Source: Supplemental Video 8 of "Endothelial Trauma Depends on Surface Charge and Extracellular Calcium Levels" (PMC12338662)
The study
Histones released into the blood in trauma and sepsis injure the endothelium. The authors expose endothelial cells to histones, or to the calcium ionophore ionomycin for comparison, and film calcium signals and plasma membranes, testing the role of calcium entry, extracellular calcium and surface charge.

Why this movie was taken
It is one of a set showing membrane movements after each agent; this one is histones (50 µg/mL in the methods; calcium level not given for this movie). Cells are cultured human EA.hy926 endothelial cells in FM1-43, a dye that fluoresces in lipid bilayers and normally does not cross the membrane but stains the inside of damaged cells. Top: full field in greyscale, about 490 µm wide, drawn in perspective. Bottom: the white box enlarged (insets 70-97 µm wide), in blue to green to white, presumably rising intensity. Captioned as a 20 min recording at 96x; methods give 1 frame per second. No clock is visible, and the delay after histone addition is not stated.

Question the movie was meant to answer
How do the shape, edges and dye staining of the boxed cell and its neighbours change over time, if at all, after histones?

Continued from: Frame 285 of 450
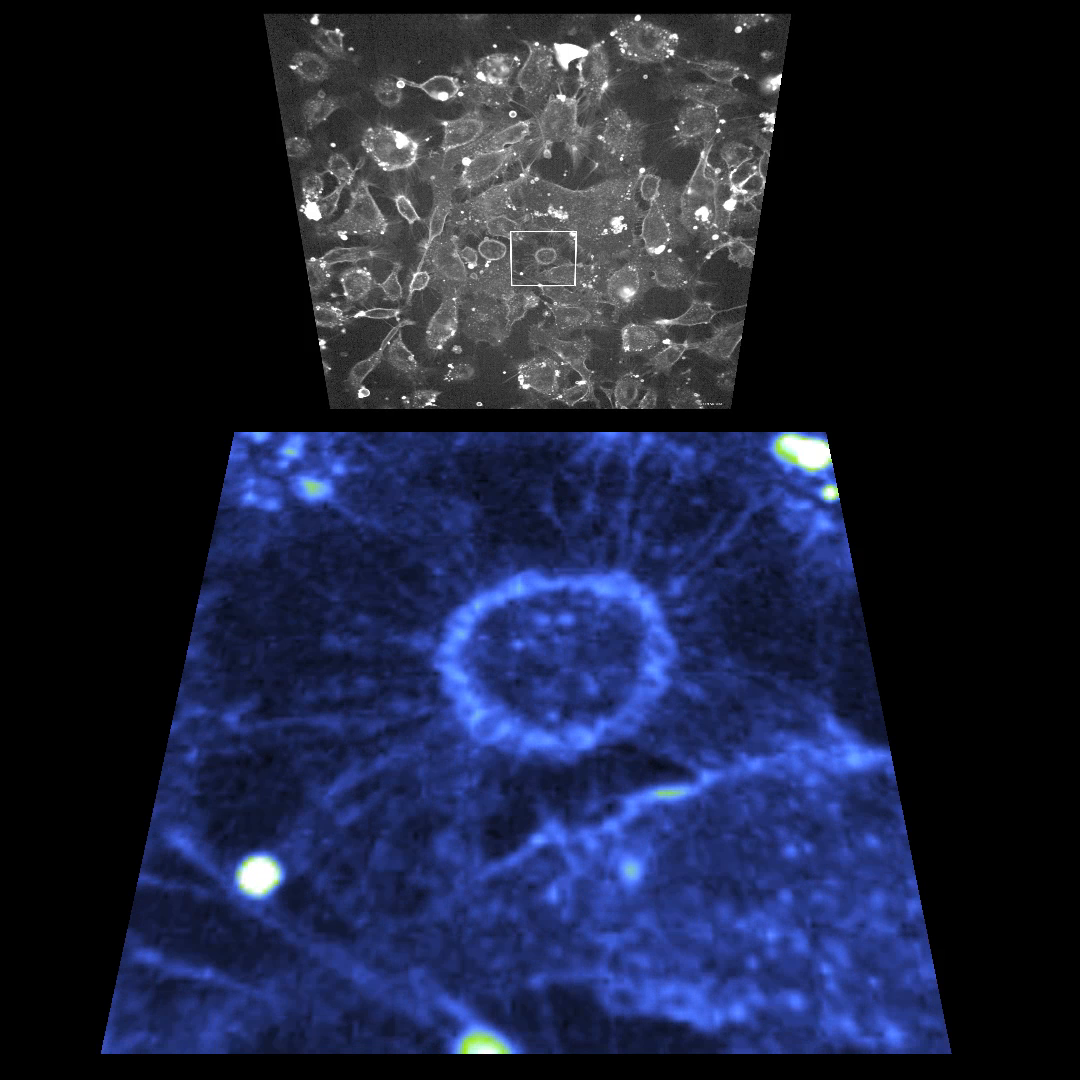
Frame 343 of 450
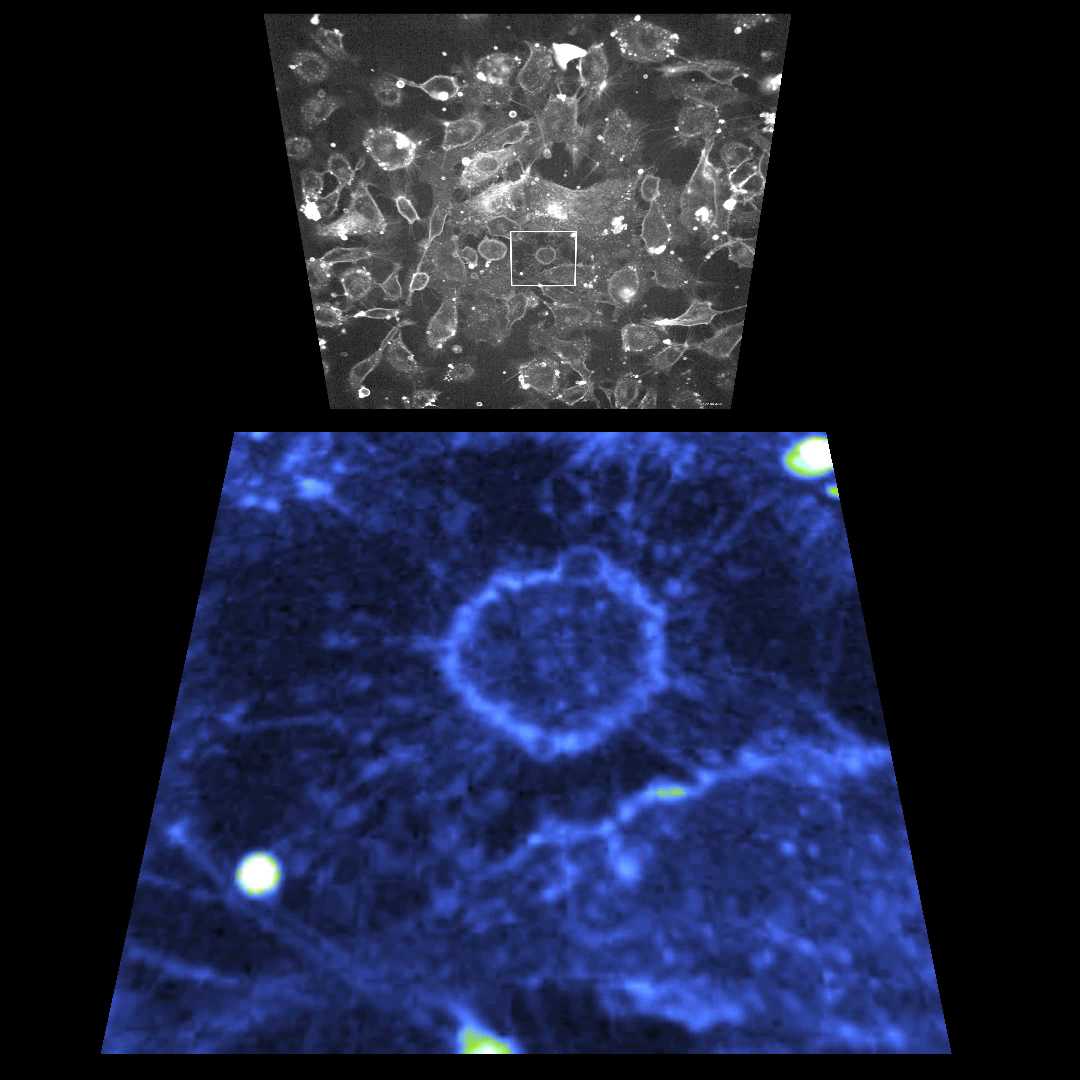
The boxed cell keeps blebbing at nearly constant size, while several other cells appear to lose their membrane barrier. Small bulges come and go along its upper edge before one bleb, roughly 4 µm wide, inflates within about 12 s and remains raised at the end. Its thin, dye-outlined wall and dim lumen suggest that cortical pressure is pushing membrane away from its cortex. Bulges at changing sites imply that attachment fails locally and partly recovers.

In the wider layer, a spread cell toward the lower right of the full field brightens internally first, followed within about a minute by spread cells just above the box and a thin cell near the upper right, and later by one near the far left. Starting steeply from steady, dim levels and still rising at the end, strongest toward some cell centres, this signal fits FM1-43 reaching internal membranes through permeabilised plasma membrane better than steady endocytosis. Onsets at scattered sites within some two minutes suggest cells reaching a similar injury threshold, rather than spread from one cell alone. The boxed interior merely becomes hazier as its puncta fade, possibly through a focus shift. Rounding and blebbing therefore need not coincide with dye flooding: some flooded cells are still spread.

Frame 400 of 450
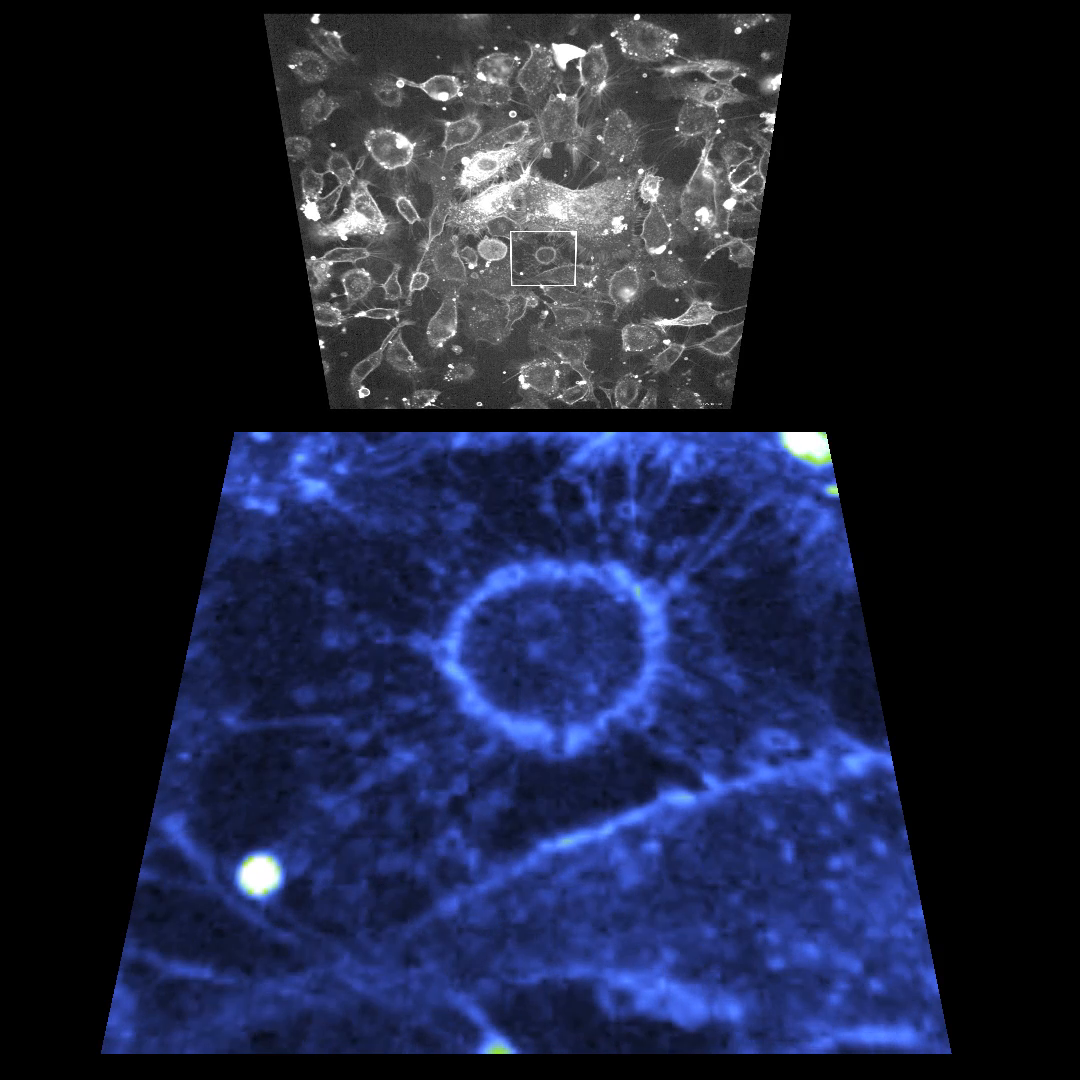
The boxed cell pulls its large bleb back and keeps its barrier, while its lower neighbour's edge goes taut. The bleb flattens over about 2 min, the pace known in other cells when cortex rebuilds beneath the membrane and draws it in [PMC4632591]. Only small bulges remain along a nearly unchanged circular outline, and tiny dye-outlined rings beside the lower margin could be small blebs or shed vesicles.

The neighbour's crumpled border straightens within about 80 s and its brightest fold dims. Tension between remaining anchors probably pulls slack membrane out, though the movie cannot tell contraction from changed attachment. Fibres running to the cells above regain their contrast, so their earlier fading was probably partly focus. The fan toward the lower neighbour stays faint, which leaves tether loss there a reasonable explanation.

Spread cells above the box brighten further. A rounded cell just beside it and a small cell at the far end of the brightest spread cell also fill with FM1-43 over several minutes, probably through permeabilised membrane. Rounded cells can therefore flood too, yet the boxed cell's interior stays dim.

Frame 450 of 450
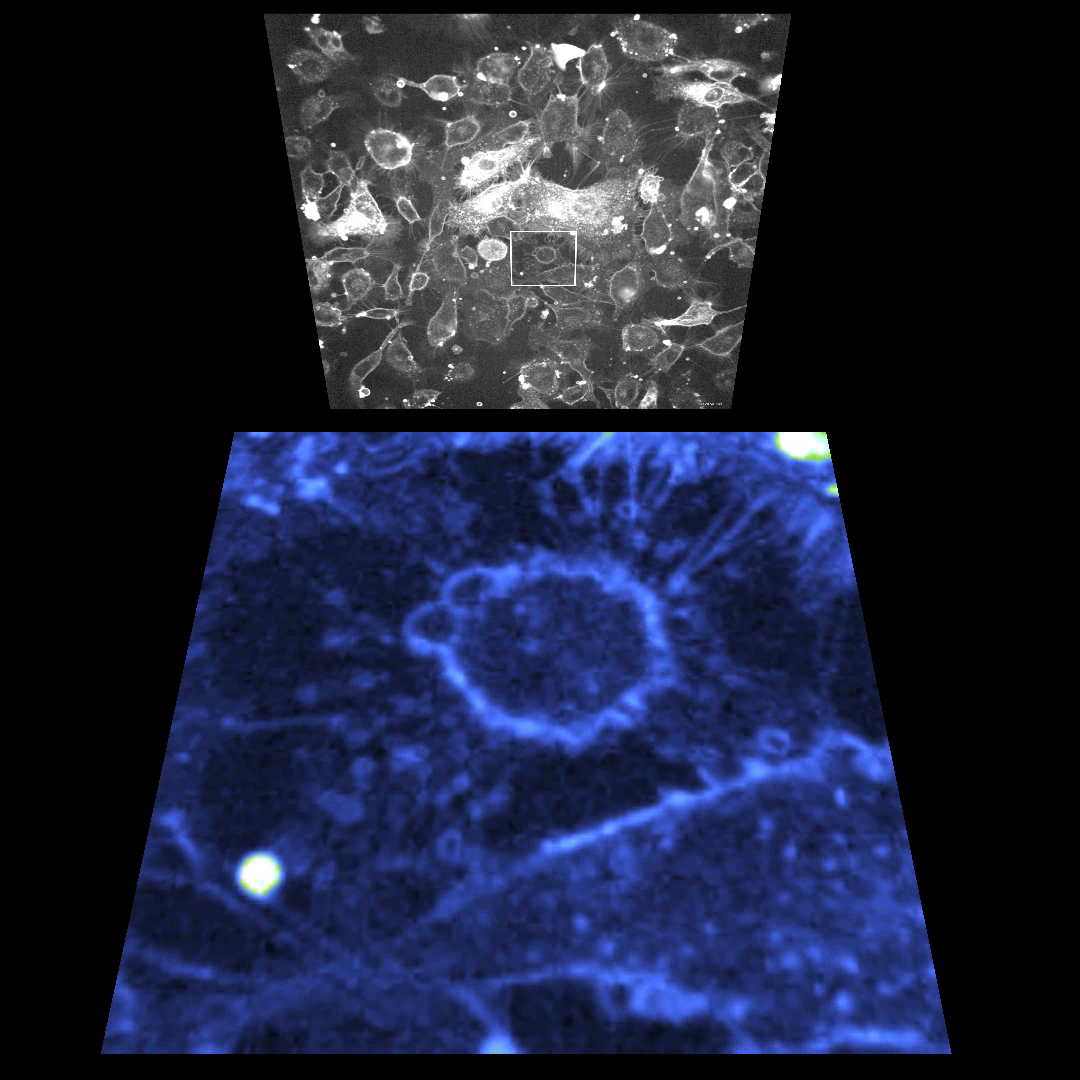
The boxed cell is blebbing again, with its barrier apparently still intact. After about 75 s of little change, a bleb roughly 5 µm wide inflates within some 4-8 s on the upper gap-facing side. A second rises just as quickly beside it about 85 s later, near a strand attachment, while the first shrinks slightly. Both remain raised at the end. Clustering suggests locally weakened membrane-cortex attachment, perhaps spreading sideways, with cortical pressure driving inflation. The body stays nearly constant in size, but its rim becomes scalloped and angular.

The cell interior and bleb lumens stay dim to FM1-43, so these blebs show no sign of dye flooding. The lower neighbour's border stays taut, without rounding up.

Elsewhere, a spread cell near the upper right edge of the layer brightens internally, and late in the interval another does so near the lower edge; both are probably permeabilised. Overall, retraction, blebbing and barrier failure appear separable, although without an untreated control this movie cannot assign each to histones or calcium.

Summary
Endothelial cells stay spread because adhesions resist the pull of their actomyosin cortex, while the plasma membrane keeps calcium and FM1-43 out. In this movie those functions fail separately. The timestamp in the field advances about 4 s per frame, so the clip spans about 30 min rather than the captioned 20. The boxed cell withdraws its gap-facing edge and loses its corners by about 4 min (frame 63). It releases its opposite tail by about 7.5 min and is nearly circular by about 15 min (frame 228), with its long axis reduced from about 41 to 23 µm and its outlined area by about 60%. Fine membrane fibres mark the vacated ground.

Small bulges come and go from about 12 min, and from about 17-19 min the cell blebs at nearly steady size: the larger blebs inflate within about 4-12 s, and two flatten again over roughly 1.5-3 min, which suggests a still-active cortex. Two blebs stand side by side at the end. Its interior stays dim to FM1-43. Its lower neighbour remains spread, with a border that turns taut by about 25 min. Elsewhere, a very bright patch at about 14 min is probably settling debris, and cells begin to fill with dye at about 20 min, probably through permeabilised membranes.

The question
The boxed cell changes from spread and angular (frame 1) to smooth and rounded (frames 63 and 228), then becomes scalloped and blebbing (frames 343 and 450). It never visibly floods with dye. Its lower neighbour keeps its spread shape, although a gap opens beside it and its free border straightens (frame 450). Beyond the box, several spread cells, a rounded cell and a small cell fill with FM1-43 (frames 343 to 450).

The movie answers clearly how the boxed cell's shape and edges change, and less surely for dye entry, because focus and a single optical view limit the reading. The authors' companion clip that continues this field supports the pattern: the boxed cell is still round and dim some 20 min later, while more cells fill. It answers only partly for why: with no untreated control, calcium signal or known start of exposure, it cannot attribute these changes to histones.

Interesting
1. Rounding and dye entry are uncoupled: the boxed cell rounds without flooding, while cells above it flood while spread (frame 450). Contraction or de-adhesion may not require gross permeabilisation. I am fairly confident of the pattern, less so of the cause. Test: image calcium, an impermeant nuclear dye and cell shape together, with and without myosin inhibition.

2. Dye-filled cells cluster just above the box (frames 343 and 450), yet the first onsets come within some two minutes at scattered sites, after about 20 min of steady dimness. That favours a shared injury threshold, though spread between neighbours through junctions or released factors could add to it within the cluster; with so few cells, chance is possible. Confidence is low. Test: spatial statistics of onset times on many fields, labelled histones, and gap-junction or ATP-receptor blockers.

3. Where fibres lay on the gap side, the signal becomes less thread-like and more spotted, and small rings remain late on (frame 450); a ring also sits on a fibre above the cell. Retraction fibres may be swelling or fragmenting into vesicles, as when migrasomes form on retraction fibres [PMC9950420], a possible source of membrane debris, although focus changes could mimic this. Confidence is low to moderate. Test: z-stacks with a membrane-anchored fluorescent protein and tetraspanin 4, and vesicle counts in the medium.

